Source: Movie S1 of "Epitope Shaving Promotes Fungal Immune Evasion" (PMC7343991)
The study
The authors grow the fungus C. albicans in different media, with gene deletions or an enzyme inhibitor, measure how much β-1,3-glucan is exposed at its surface, and test how mouse macrophages and human blood immune cells respond to it.

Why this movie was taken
It is the glucose-only control for wild-type fungus (strain SC5314), to be compared with fungus grown in glucose plus lactate. The fungal cells were inactivated with thimerosal before filming, then mixed with macrophages grown from the bone marrow of C57BL/6 mice, at 3 yeast cells per macrophage. Single grey panel; no fluorescent marker is described for this movie. Filmed on a spinning disk microscope. The methods give one image every 2 min for 2 h, and the caption says the first 2 h; the file has 45 frames, fewer than that would give, so exact frame times are uncertain. No clock or scale bar is visible in the first and last frames.

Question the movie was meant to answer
How do macrophages interact with glucose-grown wild-type C. albicans cells, and how many fungal cells, if any, does each macrophage take up?

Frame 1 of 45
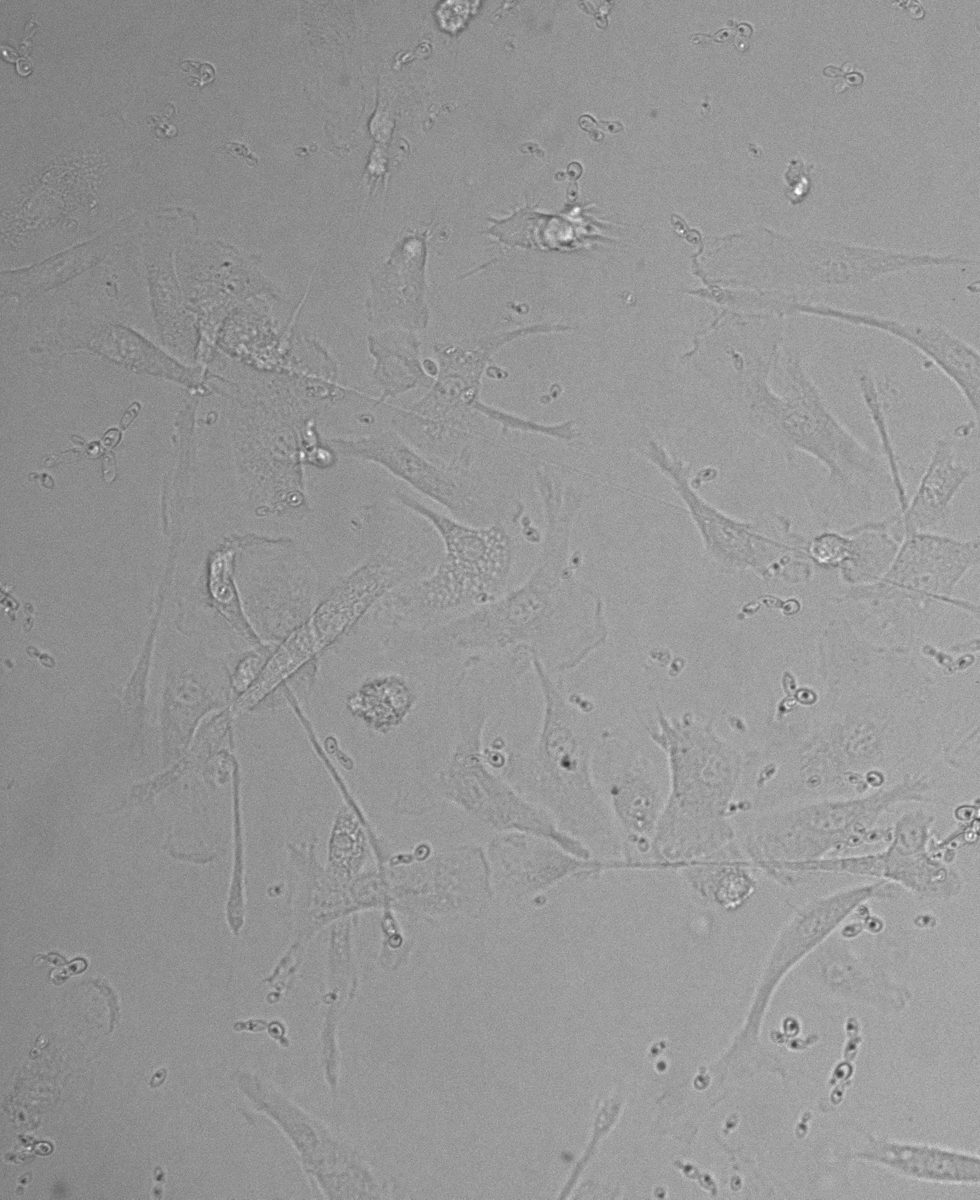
Macrophages derived from mouse bone marrow share the dish with killed C. albicans yeast, and the film will test how readily they find, bind and engulf them. The macrophages adhere as thin, spread or spindle-shaped cells, many with visible nuclei and long processes that reach toward neighbours; a few are rounded and granular, perhaps poorly attached or dying. The yeast are the small, sharp-walled ovals, many still joined to buds or in short clusters. Because thimerosal has inactivated them, they should neither grow nor form hyphae, so changes in their position should come from macrophages or drift.

In other work, macrophage Dectin-1 binds β-1,3-glucan in the yeast wall, triggering actin-driven engulfment into a phagosome, while outer mannan hides much of that glucan. Lactate is known to increase this masking, so these glucose-grown cells provide the more exposed baseline.

At this point, the encounter is at an early stage: most yeast lie free between macrophages. Some lie against or over macrophage bodies, including a group beside the elongated cells in the close-up, but unlabelled transmitted light cannot show whether these are inside, attached or simply overlapping. Attached buds will also complicate counting, since one engulfed cluster may contain several cells.

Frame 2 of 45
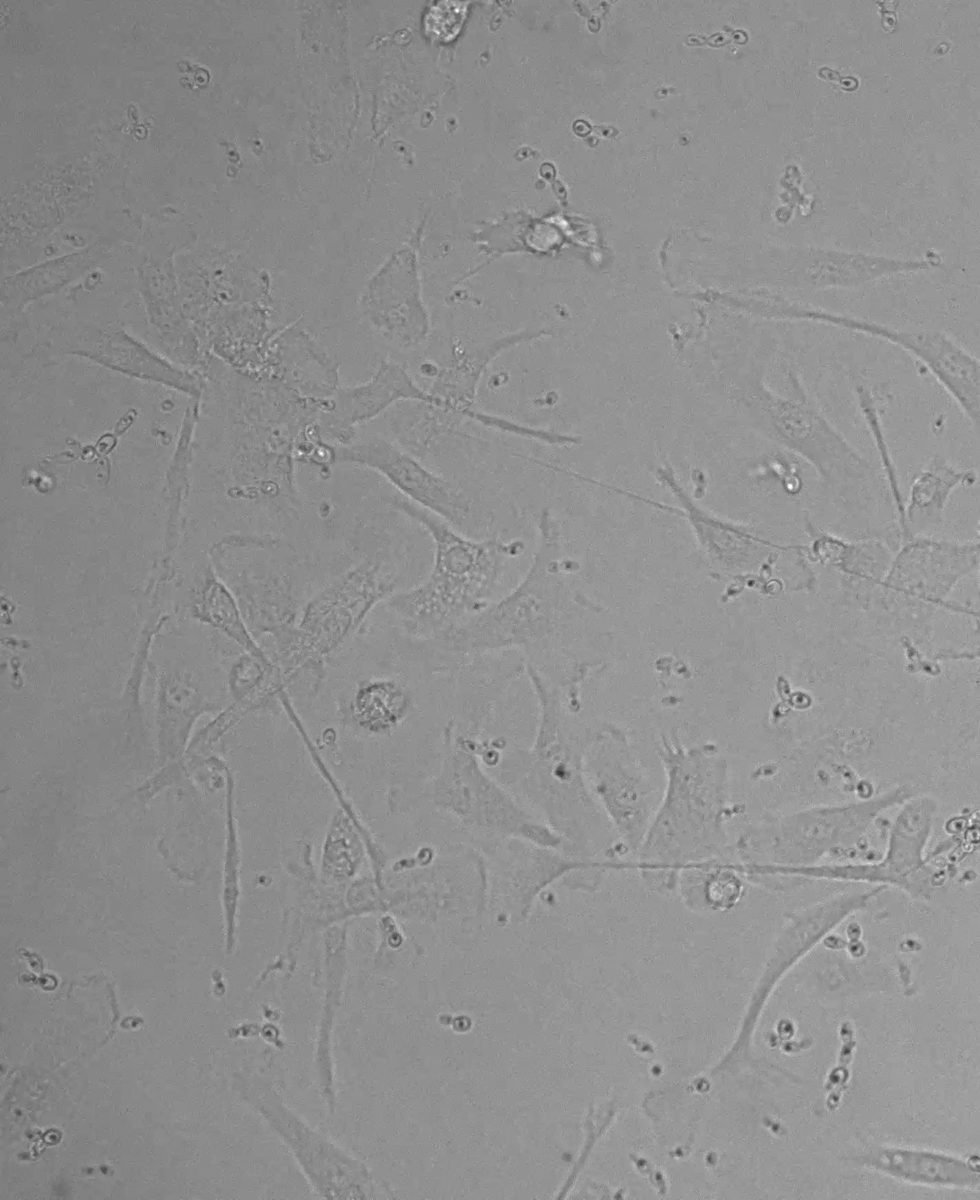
The macrophages are already remodelling, but no uptake can be confirmed yet. Near the upper centre, one broad cell loses the bright bump at its tip and sends a thin, pointed extension upward, giving it a pear shape without narrowing its body. The spiny bright cell beside it keeps most of the fine projections on one side, while a rounded flap takes the place of several on the other. Such reshaping probably reflects actin-driven protrusion as macrophages probe their surroundings. It need not be a response to fungus, and a change in image sharpness also alters some edges.

Several free yeast have shifted or newly appeared between macrophages. Because the yeast are killed, settling and drift are the likely causes; a blurred group beside a macrophage on the right is probably still above the dish surface. A nearby yeast chain now lies closer to a macrophage's lower edge, a possible contact. In the close-up, the small yeast group lies in the gap between macrophage arms, so it looks more trapped between cells than engulfed, while the neighbouring yeast trio stays beside the curved macrophage.

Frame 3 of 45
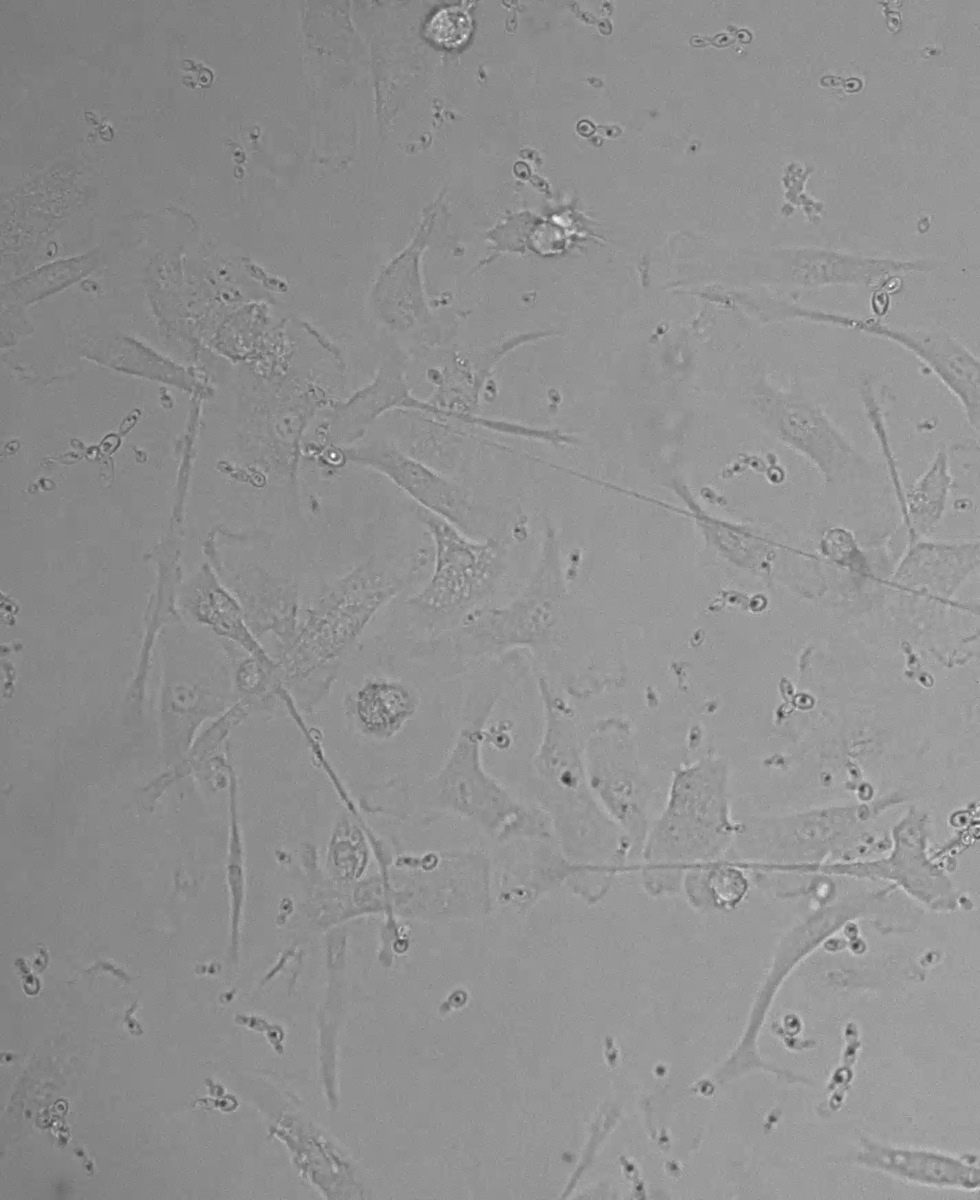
The yeast are still settling onto the macrophage layer, and the macrophages are reworking their edges, so contacts are forming but I see no clear engulfment. The blurred group beside the right-hand macrophage is now a sharp chain, supporting the idea that it was sinking from above. A new yeast pair lies across an elongated macrophage at upper right, and more single yeast have appeared between cells.

In the close-up, the macrophage with a fringe of fine projections has pulled most of them back into a blunter edge. Its side now meets a small yeast group that lay just off it before. This is a candidate for binding, perhaps through Dectin-1, but chance overlap remains possible. The chain I suggested was touching the macrophage above it has turned and now lies clear of its edge, so it was not firmly held. The yeast in the gap between macrophage arms remain there, and the free trio has hardly moved.

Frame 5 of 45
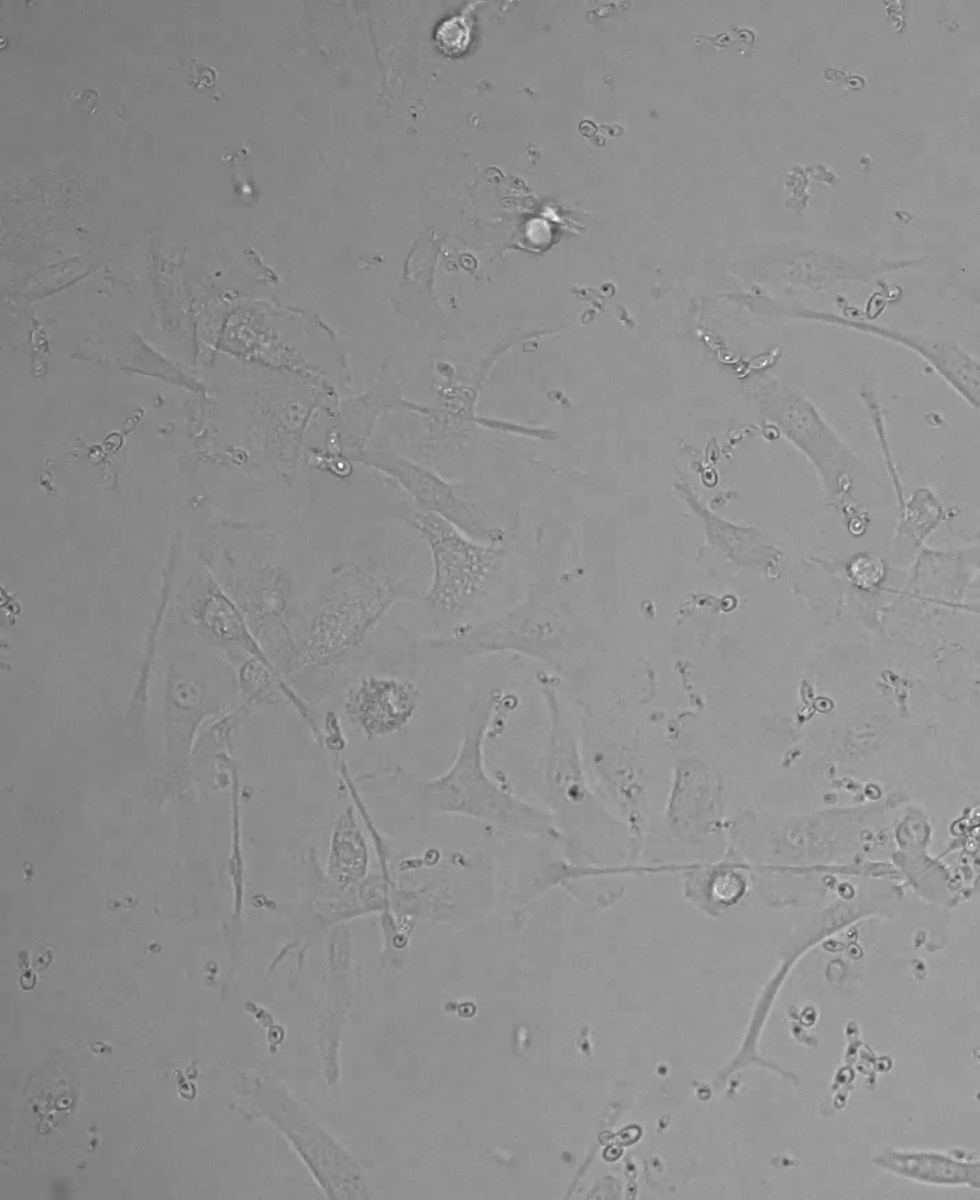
The macrophages are contracting and reworking long attachments while more yeast reach their layer; uptake is still not demonstrable. At right, above the close-up, a very long, thin process holds through frame 4, then its span to the left of a small rounded macrophage is lost from view, while a piece remains on that cell's other side. The rounded cell has shifted and its outline has become more compact. The process may have detached under actomyosin tension, or simply become too faint to resolve. The spiny macrophage also draws in its broad flank around a compact body, keeping only a few projections.

New yeast chains now lie near both ends of an elongated macrophage. The bright, newly arrived chain at its upper end is probably still above focus, so arrival by settling explains it better than capture. The pear-shaped macrophage has shortened and its edge curves beside a yeast pair, a candidate contact. On the left, a budded yeast comes to lie free beside a spindle macrophage's thin process, but no yeast is clearly enclosed.

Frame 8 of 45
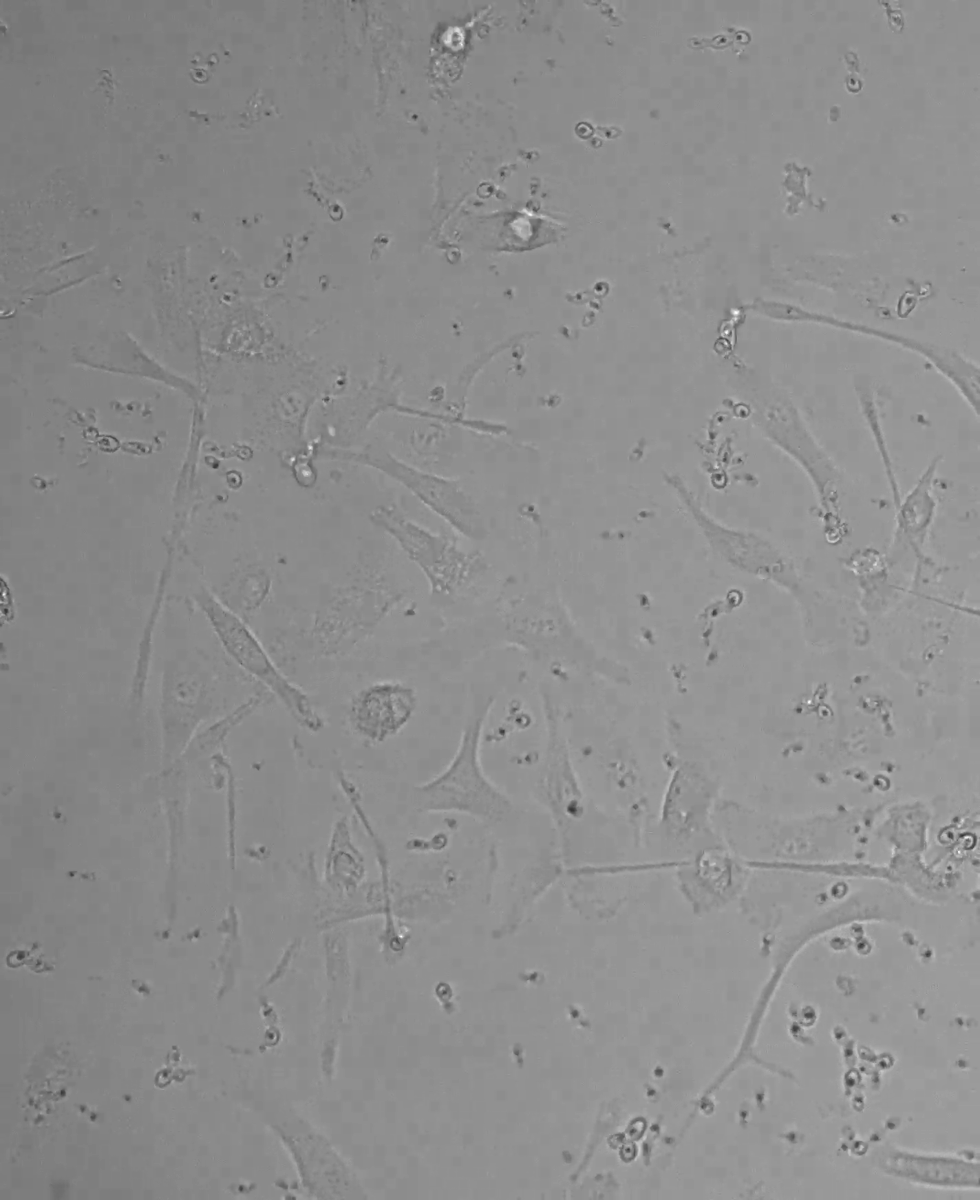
A spindle macrophage on the left gives the first convincing sign of uptake. In frames 5 and 6 a budded yeast lies free just beside its thin process. In frame 7 that process has swollen, and two ringed bodies, matching the joined yeast cells, sit in line within it; in frame 8 they remain inside a broadened tip. An actin-driven advance of membrane around bound yeast would fit. In other work, macrophage-like cells engulf killed C. albicans in about 4 min after contact (PMC3305454), so such speed is plausible, though yeast lying on top could look similar. The tip also separates from the process below.

In the close-up, the rounded cell beside the taut horizontal process keeps its bright rim until late, then flattens and reveals internal structure, as expected if it is re-adhering. The formerly spiny macrophage extends a thin, darker body around its bright centre.

Yeast now sit at several macrophage tips. The chain near the upper right-hand macrophage has gathered against its narrow end, and another group shifts along with a central macrophage's tip, which suggests attachment. The long process above the close-up reappears in frame 6 before fading again, so it had probably not snapped.

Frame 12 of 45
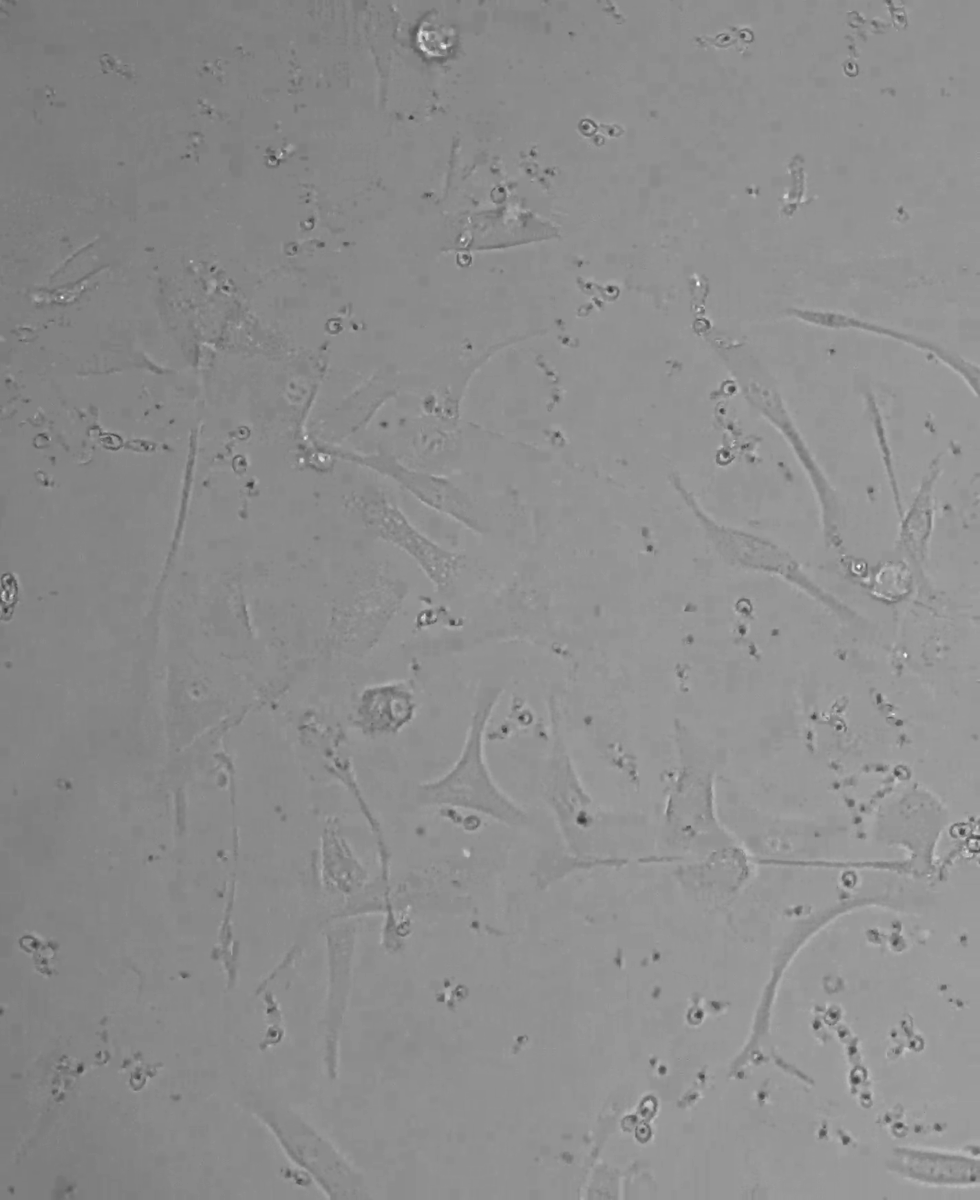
The macrophages are switching quickly between stretched, contracted and spread shapes, which changes which yeast they can reach. On the left, the spindle cell with two ringed bodies in its tip holds them through frame 9, then collapses toward that end within about one frame, probably by rear detachment and actomyosin contraction. It becomes a rounded clump, and dark bodies now string out between it and the process below, so I cannot tell whether the yeast are still inside.

At upper right, one macrophage withdraws its narrow tip and leaves the yeast chain behind, so the chain was not firmly held. The macrophage below lengthens until its upper end meets that chain. Its lower end lies by yeast next to the bright rounded cell, and the central macrophage also keeps yeast at its tip, consistent with binding.

In the close-up, the curved macrophage shortens its forked tail, the re-adhering cell flattens further, and the macrophage beside the right-hand yeast pile opens into a broad fan, probably through actin-driven lamellar spreading. Most of that pile stays outside its edge.

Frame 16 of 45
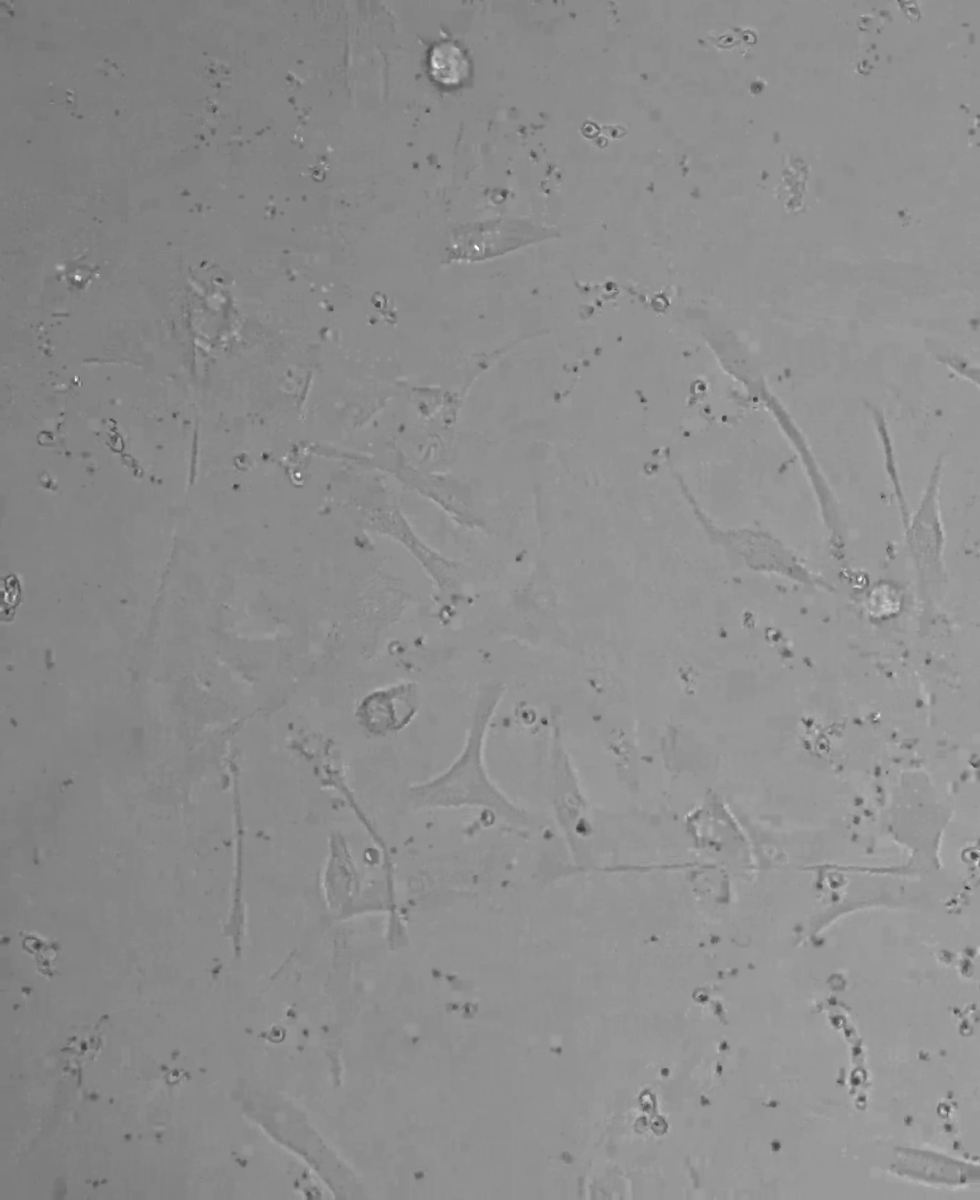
The curved macrophage in the close-up is hauling in its rear. Its forked tail first thins to a single strand, then shortens sharply late in the interval, consistent with adhesion release and actomyosin contraction. A small round body near the tail's end travels with it toward the cell body. It may be a bound yeast, though a swelling of the tail itself could look similar. Just above the taut process, the once-fringed macrophage also draws down from a tall sheet into an arched, granular body, while the re-adhered cell below it becomes almost flat.

The wedge-shaped macrophage near the top is a weaker uptake candidate than the left spindle cell: yeast sit at its left corner at first, but by the end they are no longer distinct and bright granules appear at that end. Engulfment would fit, but so would overlap or loss of image detail. The collapsed spindle cell keeps dark bodies in and beside its clump.

Elsewhere contact looks loose. The yeast chain that the elongated upper-right macrophage had reached swings sideways, leaving the cell's blunt end beside it. The bright cell at that macrophage's lower end rounds up more compactly.

